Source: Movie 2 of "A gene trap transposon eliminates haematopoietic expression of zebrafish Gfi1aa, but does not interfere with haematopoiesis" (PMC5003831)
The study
The authors made zebrafish gene-trap lines carrying a GFP transposon to find genes active in embryonic blood formation. In one line, qmc551, the transposon sits in intron 1 of gfi1aa, which encodes a transcriptional repressor. They describe where and when GFP is expressed and examine blood development in carriers.

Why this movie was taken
To follow GFP-positive cells live at the dorsal aorta in the trunk. The embryo is qmc551;flk1/kdrl:tdTom double transgenic: GFP (green) reports gfi1aa promoter activity; tdTom (red) marks endothelial cells and outlines the vein. Overlap looks yellow to orange. Confocal time-lapse, single 2.1 µm optical sections, starting at 31 h post fertilization, one image every 3 min (from the matching figure). Anterior left, dorsal up; embryo held in agarose. After a title card, part A shows GFP only, part B both colours; annotated still frames are included. Horizontal green streaks inside vessels are circulating primitive red blood cells. Arrows were added by the authors. End time and grid spacing are not stated.

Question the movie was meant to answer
How do GFP-positive cells at the dorsal aorta behave over time, and which of them carry the endothelial marker?

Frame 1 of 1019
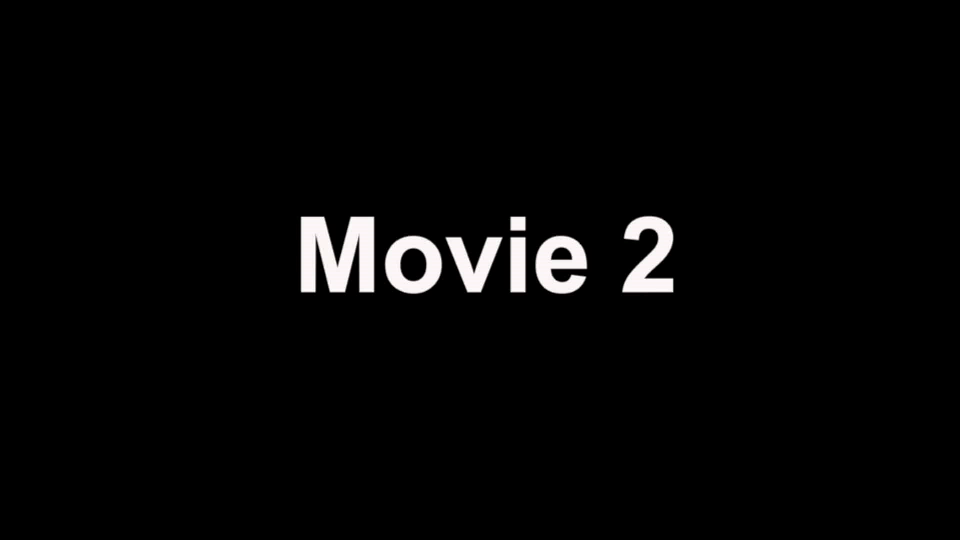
The dorsal aorta of a zebrafish embryo, the main trunk artery, is both a vessel and a source of blood. Its wall is a thin endothelial sheet lying above the axial vein, and primitive red cells made earlier already circulate through both vessels. From other work, at roughly 30 to 60 h some endothelial cells in the aortic floor become haemogenic: Runx1 switches on a blood programme, and the cells bend out, round up and leave into the space between artery and vein, mostly without dividing. Many then enter the vein and seed the caudal haematopoietic tissue. In mouse, Gfi1 and Gfi1b help this transition by repressing endothelial genes.

Here GFP reports gfi1aa promoter activity and kdrl:tdTomato marks endothelium. A GFP-positive cell carrying tdTomato in the aortic floor would probably be haemogenic endothelium, although both proteins are long-lived, so a cell could keep either signal after its promoter shuts down. GFP without tdTomato would fit primitive blood cells. Following cells from 31 h should show whether the double-positive ones stay in the wall or leave it.

The opening frame is only a title card, so it shows no cells and the state of the aorta cannot yet be judged.

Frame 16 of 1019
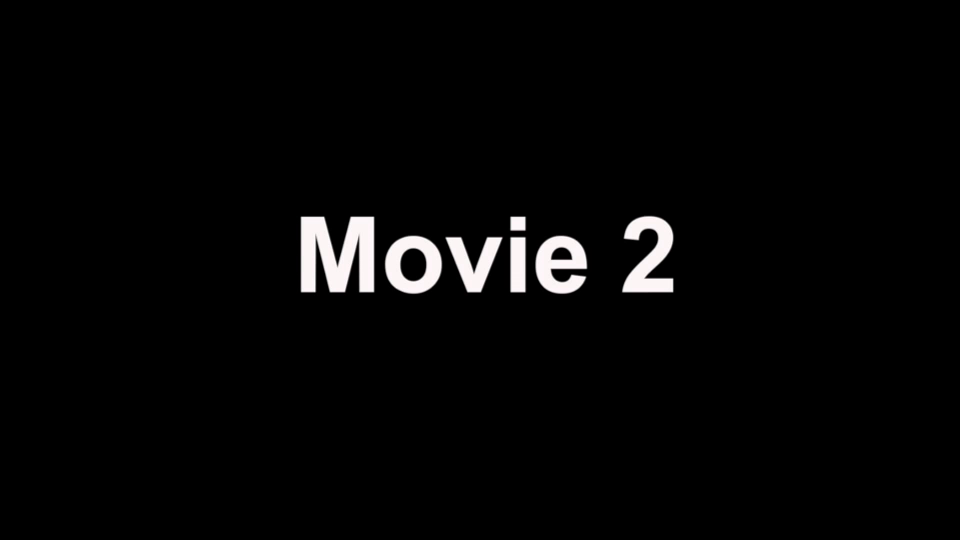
The aorta and its blood cells are still out of sight: the title card persists, so no embryonic time has been recorded and neither gfi1aa promoter activity nor the endothelial marker can be read yet. The lack of signal here says nothing about whether gfi1aa is on or off at 31 h, and the expectations set out earlier are neither supported nor weakened.

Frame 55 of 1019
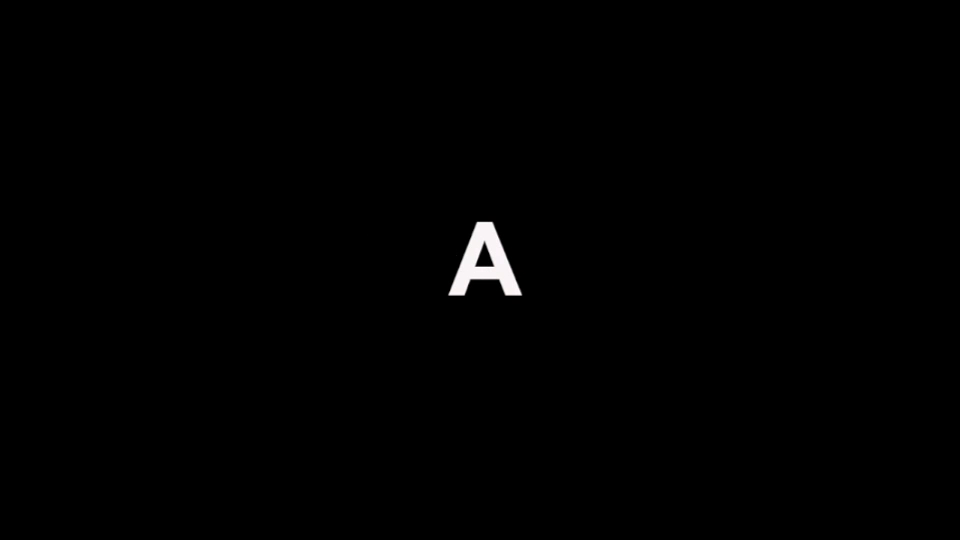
The cells of the aorta remain unseen: only the label for part A has replaced the title, so nothing has yet been learned about gfi1aa activity or cell behaviour in this embryo. Part A will show the GFP reporter alone, which limits what it can say about identity. Primitive red cells and any haemogenic cells in the aortic floor could both carry GFP, and without kdrl:tdTomato they can be separated only by behaviour. Red cells carried by flow should smear into streaks within one scan, whereas a cell anchored in the vessel wall should keep its place and outline from one 3-minute image to the next. A GFP-positive cell that holds still would therefore be a candidate wall cell, but a blood cell stuck to the endothelium or a resident cell just outside the vessel could look the same until part B adds the endothelial marker.

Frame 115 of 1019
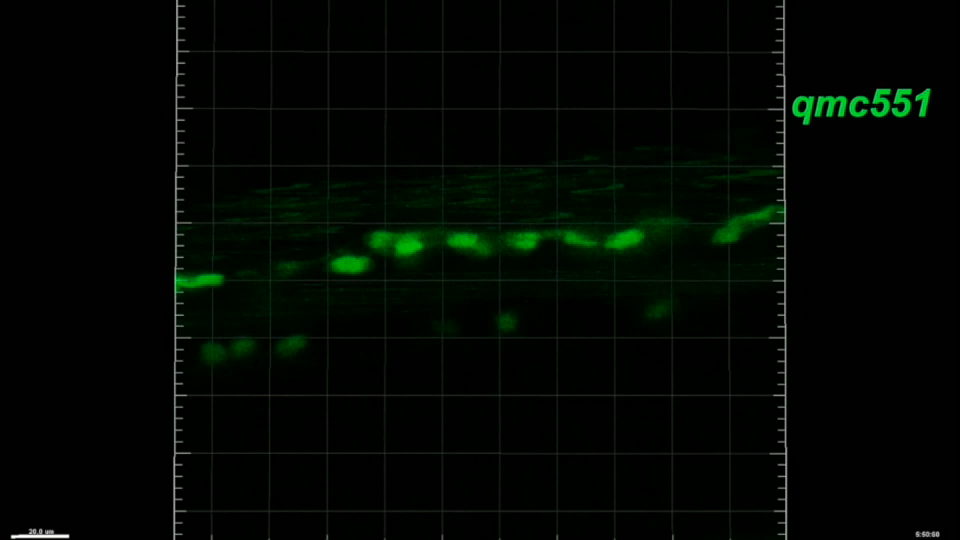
The floor of the dorsal aorta holds a row of cells with strong gfi1aa promoter activity. At least seven bright GFP-positive cells lie along the boundary between two flow channels: streaking red cells fill the aortic lumen above them, and fainter streaks mark the vein below. The row cells keep crisp outlines while red cells smear, so they are anchored or at least not carried by flow. Their position fits haemogenic endothelium, though adherent blood cells remain possible without tdTomato.

Their shapes differ. Cells toward either end of the field are flat and stretched, like endothelium, while several between them are thicker, and one sits slightly below its neighbours. These may be different stages of rounding out of the wall, but one image cannot show movement. Along the vein's ventral side, dimmer, rounder GFP-positive cells are also slow enough to image sharply. They could be lodged primitive blood cells or resident cells, with lower gfi1aa activity or partly out of focus.

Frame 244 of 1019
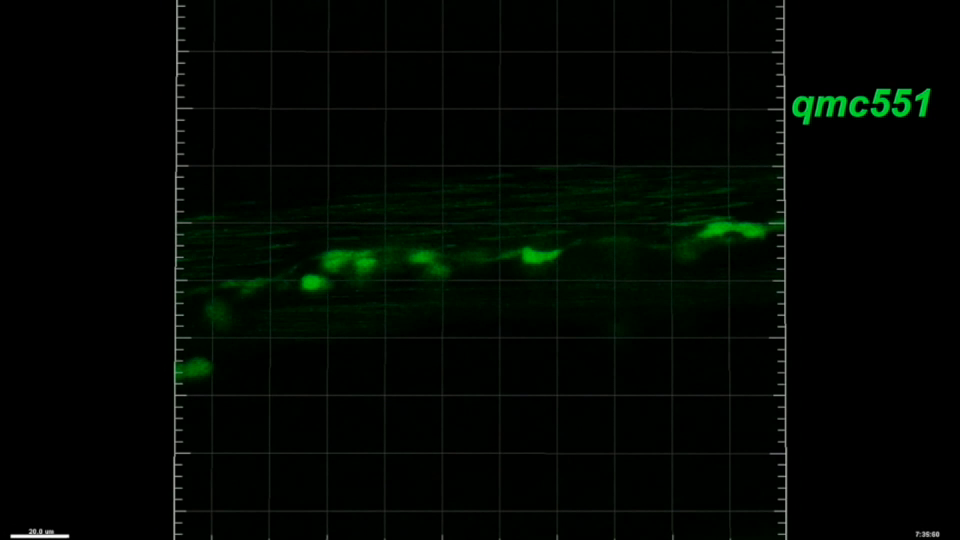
Endothelial-to-haematopoietic transition is probably under way in the aortic floor. By the clock, this interval covers 1 h 45 min. The cell the authors mark, in the posterior part of the row, starts thin and flat, then bows ventrally over the first 50 min, its concave face toward the aortic lumen and its ends still drawn out along the wall. It then thickens into a compact wedge. This fits an endothelial cell contracting while its edges stay anchored, but the cell has not yet left.

The space around it exchanges cells faster. A compact neighbour just posterior is lost within about 25 min. Nearly an hour in, a small GFP-positive bead appears against the marked cell's anterior-ventral edge and fills out to a cell-sized sphere within about 6 min. It stays for roughly half an hour, then is gone within one 3-minute image. It may have emerged, crawled in or been a division product; its abrupt loss could mean entry into the vein or a quick move out of the thin section. Another rounded cell appears below the row further anteriorly and persists, dimmer.

The row's shared anterior shift is probably embryo growth or drift, since the cells largely keep their order.

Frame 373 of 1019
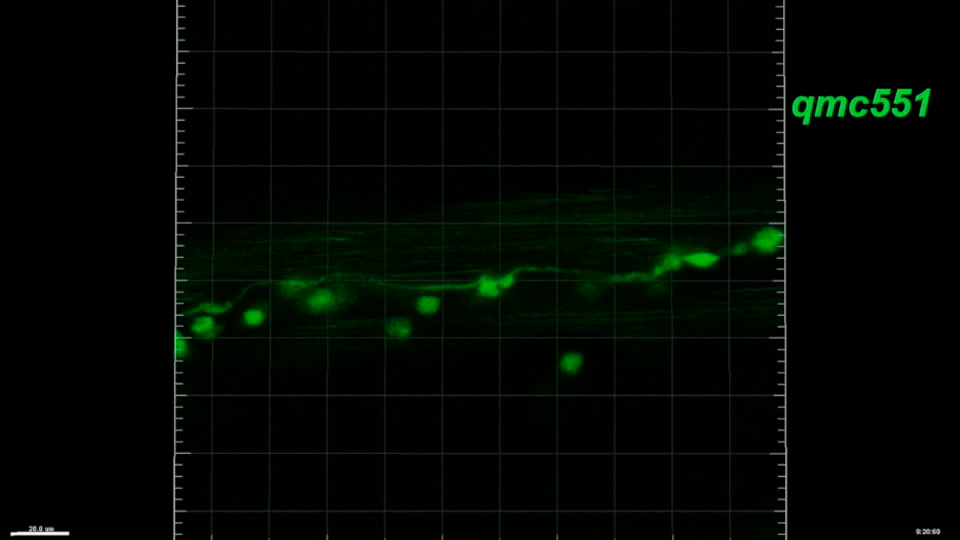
Rounded GFP-positive cells now lie separately beneath the aortic floor, but at least one reaches its place by crawling rather than by a visible exit from the wall. Over this 1 h 45 min, the most anterior cell of the earlier cluster swells and rounds within about 40 min, below a thin GFP-positive strand of wall. Compact cells in the middle of the row fade meanwhile, leaving mostly that strand. About 20 min in, a dim patch appears against the anterior edge of the wedge-shaped cell. Over roughly 12 min it shifts about 13 µm anteriorly and slightly ventrally, briefly extends a process ahead of itself, then rounds and stays. That fits a motile cell; starting beside the wedge could mean origin there or arrival from outside the section. A dimmer cell appears deeper still, and a dim one on the vein's ventral side late in the interval.

The wedge-shaped cell remains anchored, cupped toward the aortic lumen with long thin arms. In other work, cells filmed from the cup stage took on average about 5.5 h to leave (PMC6105311), so hours of bending need not mean arrest. The strand of wall above the rounded cells stays continuous, so the lumen remains closed. No cell is seen leaving the wall, and no entry into the vein is visible.

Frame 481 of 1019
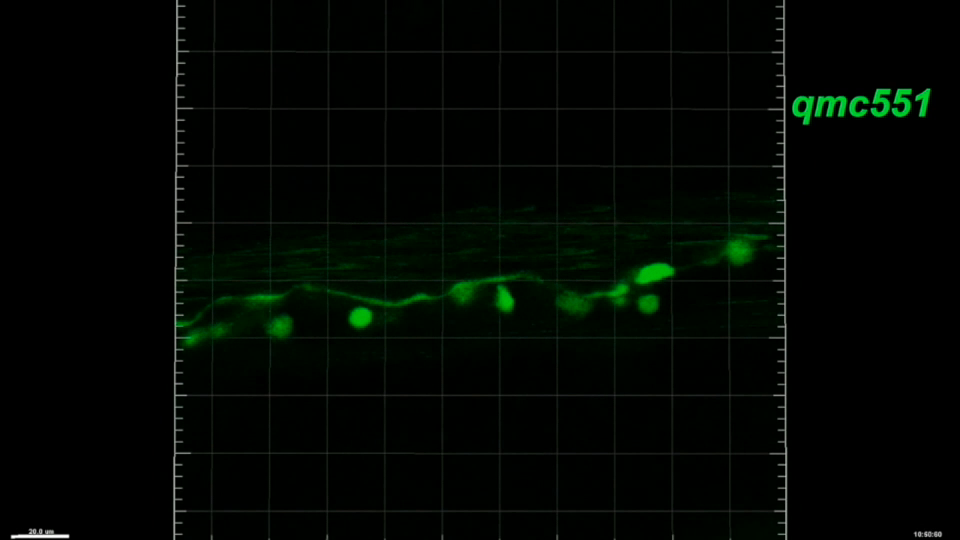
The space beneath the aortic floor proves to be a crossing point for motile cells, and one of them may be carried off. One GFP-positive cell, parked on the vein's ventral side while changing shape for about 45 min, then moves dorsally about 20 µm in another 45 min and becomes elongated beneath the aortic floor. It moves independently of its neighbours and across the flow, so it is probably crawling, perhaps as a primitive myeloid cell. This weakens my use of position alone as evidence of aortic origin.

The deeper cell anterior to the wedge elongates, drops ventrally, then shifts about 20 µm headward within one 3-minute image and is gone by the next. Headward is the direction of venous return, so slow rolling in the vein is plausible, though entry itself is not resolved.

Under the anterior wall, a GFP-positive bead a few micrometres wide appears at the wall, fills out to a whole cell within about 10 min and sinks about 12 µm over the next half hour. It may be emerging or crawling into the section.

The wedge-shaped cell stays cupped for about 45 min, then looks dimmer and rounder below a continuous strand of wall; release is not shown. Further posteriorly, a separate round cell appears beneath a thickened wall cell, its source unseen.

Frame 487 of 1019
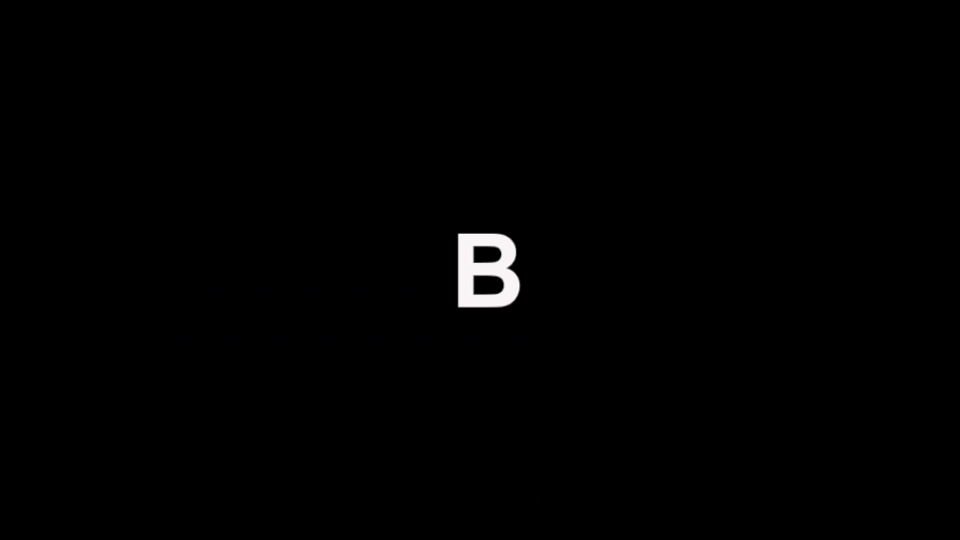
Part A ends with haemogenic transition at the aortic floor still unfinished. In its last 3-minute step, a thin GFP-positive strand of wall still runs along the lumen above several rounded cells, and the posterior flat cell remains thick and bright. A dim, rounded cell just anterior to it looks joined again to a bright strand of wall, so its dimming may have been tilt or focus rather than detachment. The most anterior of the clear round cells becomes more drawn out, which would fit crawling, but one step cannot establish this.

The label for part B shows no cells and adds no biology. The endothelial marker can now test the main ambiguity: kdrl:tdTomato in both the wall cells and the rounded cells below would support aortic origin, whereas the cell that crossed from the vein's ventral side should probably lack it if it is primitive myeloid.

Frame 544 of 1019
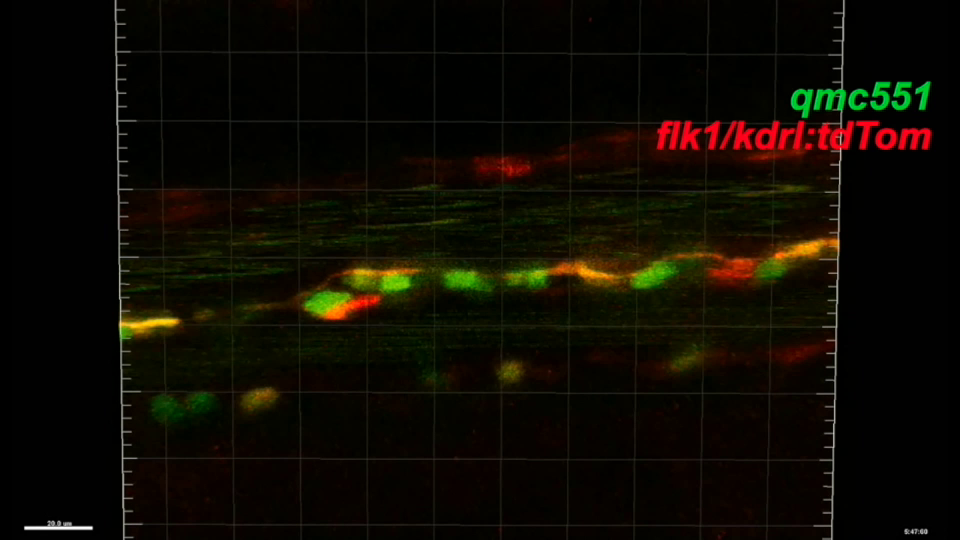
The endothelial marker separates the aortic floor into cell populations that GFP alone had merged. The arrangement resembles the opening of part A and the clock has returned to the same time, so this is the same period replayed with tdTomato, not a later stage.

Flat cells at both ends and the thin, bent cell in the posterior floor carry both gfi1aa GFP and kdrl:tdTomato, as expected of haemogenic endothelium. The aortic roof shows only tdTomato, so gfi1aa activity is mainly ventral. It is not universal there, because at least two floor-level cells are tdTomato-positive with little GFP.

Several compact cells just beneath the wall strand are strongly GFP-positive with only weak tdTomato: much less than the wall, yet more than in the dim GFP-positive pair ventral to the vein, which shows almost none. This weakens my reading of them as rounding endothelium without excluding it. They could be primitive blood cells whose tdTomato signal is partly spill from bright GFP or the adjoining wall, or recently emerged cells with dwindling endothelial protein. Ventral to the vein, other dim cells show both signals, so that group is mixed too.

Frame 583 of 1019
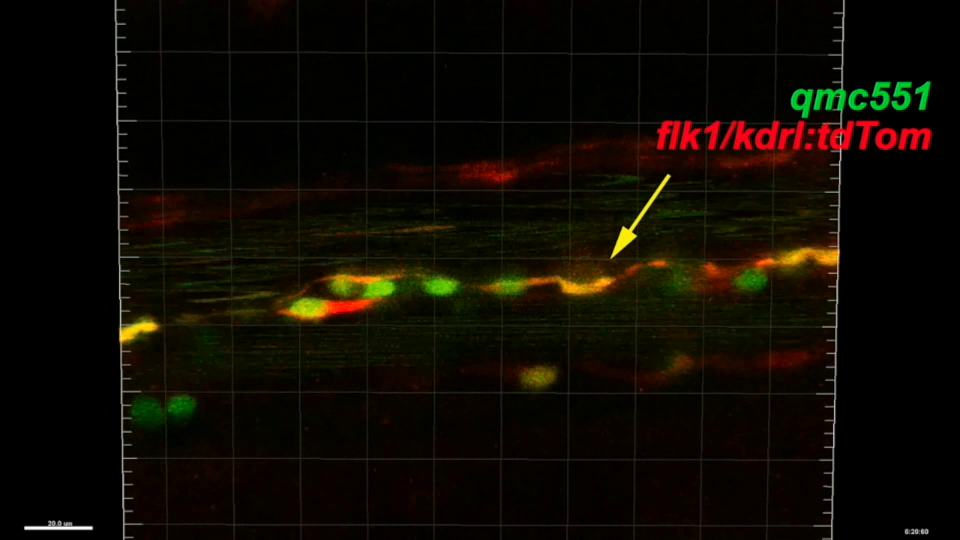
The marked cell bends while still part of the aortic endothelium, now with molecular support: over 33 min on the clock, it changes from a thin, shallow curve to a shorter, thicker cup carrying both gfi1aa GFP and kdrl:tdTomato. Thin tdTomato-positive wall continues on either side, suggesting that it shortens, probably by contraction, while its junctions still hold the lumen closed. It has not detached.

The compact, GFP-rich neighbour just posterior, with only weak tdTomato, holds its place for about 15 min, then fades to a blur over the next 10 min. It probably moves out of the optical section, as a loosely held cell might.

Beneath the vein, a double-positive cell elongates and shifts about 12 µm posteriorly within roughly 10 min, against the tissue's anterior drift, so it is probably crawling. Double labelling alone therefore does not identify wall cells. I also need to qualify my earlier note: one compact cell beneath the anterior wall now shows both signals, though overlap with its tdTomato-bright neighbour could contribute.

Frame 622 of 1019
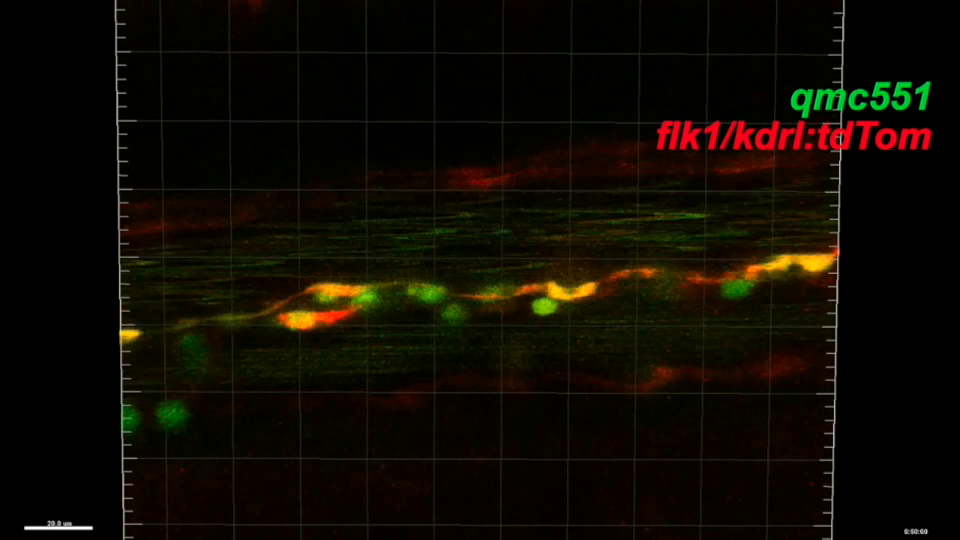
The marked endothelial cell deepens its cup over about 30 min while remaining part of the aortic wall. The double-positive cell changes from a shallow curve to a compact U, open toward the lumen, with tdTomato-positive wall still joined to both arms. This fits continued contraction with the junctions intact; release has not occurred.

In the last few minutes a small bead appears against its anterior-ventral edge and fills out within one 3-minute image into a rounded, strongly GFP-positive body. Its tdTomato is intermediate, far below the cup's but above that of the GFP-positive pair ventral to the vein. The cup above is whole, so this is probably a second cell pushing into the section rather than the marked cell leaving; blood-cell and aortic origin both remain possible, since spill from the bright cup could contribute to its tdTomato. Another GFP-rich cell comes into view more gradually below the wall further anteriorly, so this space receives cells as well as possibly releasing them.

The double-positive cell beneath the vein shifts slightly dorsally and fades, probably crawling out of the section. Further posteriorly, the double-positive end of the wall thickens, suggesting that another region may be starting to bend.

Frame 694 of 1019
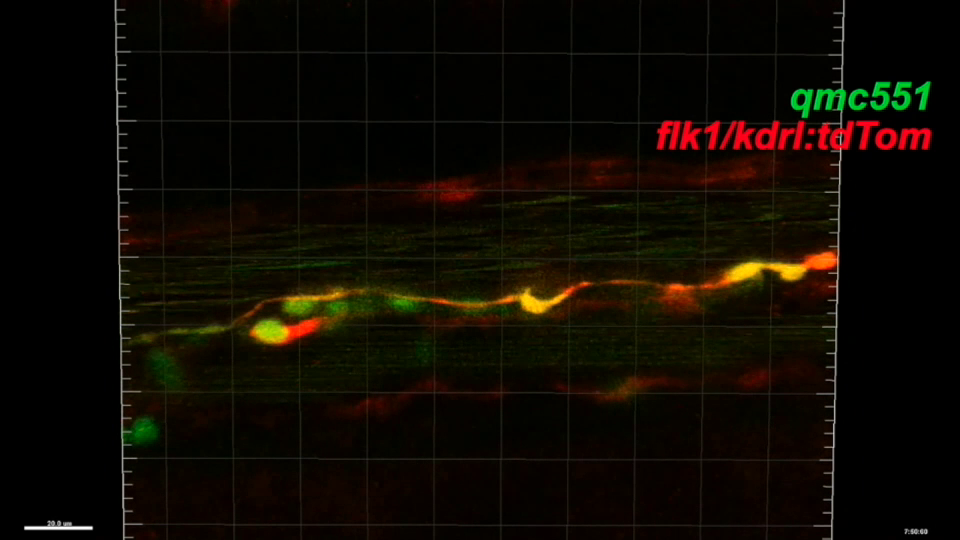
The marked haemogenic cell remains tethered to the aortic floor through another hour on the clock. Its cup compacts and becomes an asymmetric hook, thick ventrally, with tdTomato-positive wall still attached on both sides. Bending is therefore slow, and release is still not seen. The round, GFP-bright cell beneath it, with moderate tdTomato, stays for about 30 min, then disappears within one 3-minute image while the cup is intact, supporting a transient visitor rather than a product of this cup.

Further anteriorly, a small cell with both signals comes into view below the wall and stays for about half an hour. It then shifts about 13 µm headward and ventrally within one image, smears, and is gone in the next. It is a better candidate for a newly emerged aortic cell, and the sudden move in the direction of venous return makes vein entry plausible, but neither its origin nor the entry is shown. The most anterior double-positive cell rounds into a sphere beside an elongated tdTomato-only cell. Weak tdTomato within its outline suggests endothelial ancestry, though bleed-through from that neighbour remains possible.

The posterior double-positive wall now forms two bulges joined by a thinner bridge, probably two neighbouring cells starting to round.

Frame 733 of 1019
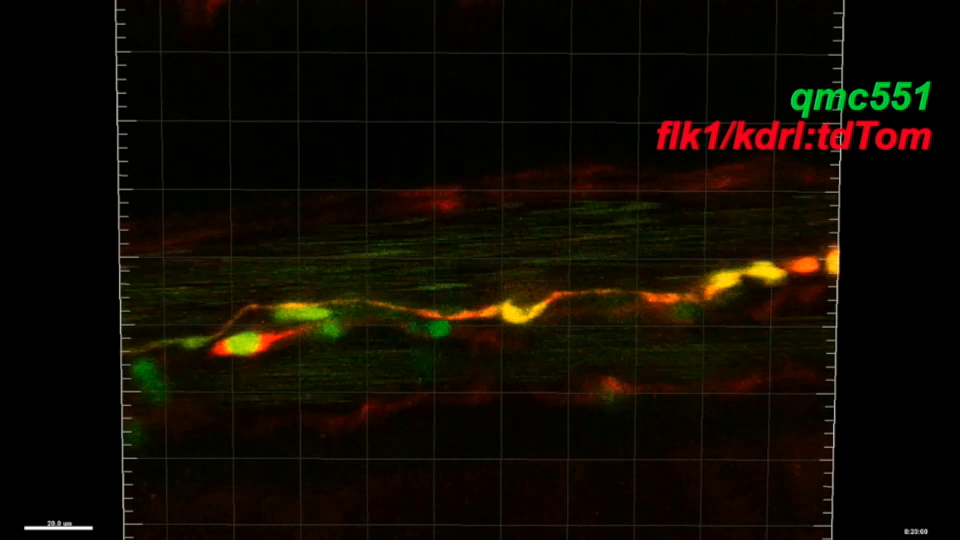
Release of the marked haemogenic cell is still pending after about 30 min more on the clock: its hook becomes a blunt wedge, but tdTomato-positive wall stays joined on both sides, so its junctions probably still hold. In the posterior wall, the two double-positive bulges become plumper and their bridge narrows, fitting two neighbouring cells rounding separately.

Beneath the wall, a GFP-positive cell appears just anterior to the wedge, shifts anteriorly by over 10 µm in roughly 10 min, briefly extends a dim process forward, then rounds and nearly stops. It shows no clear tdTomato and outpaces tissue drift, so it is probably a crawling primitive blood cell. A rounded GFP-positive cell under the anterior wall meanwhile flattens along it.

I should revise my note on the most anterior sphere: tdTomato now extends past both its ends, so its supposed tdTomato-only neighbour may be an endothelial cell wrapping it, or both signals may belong to one elongated cell.

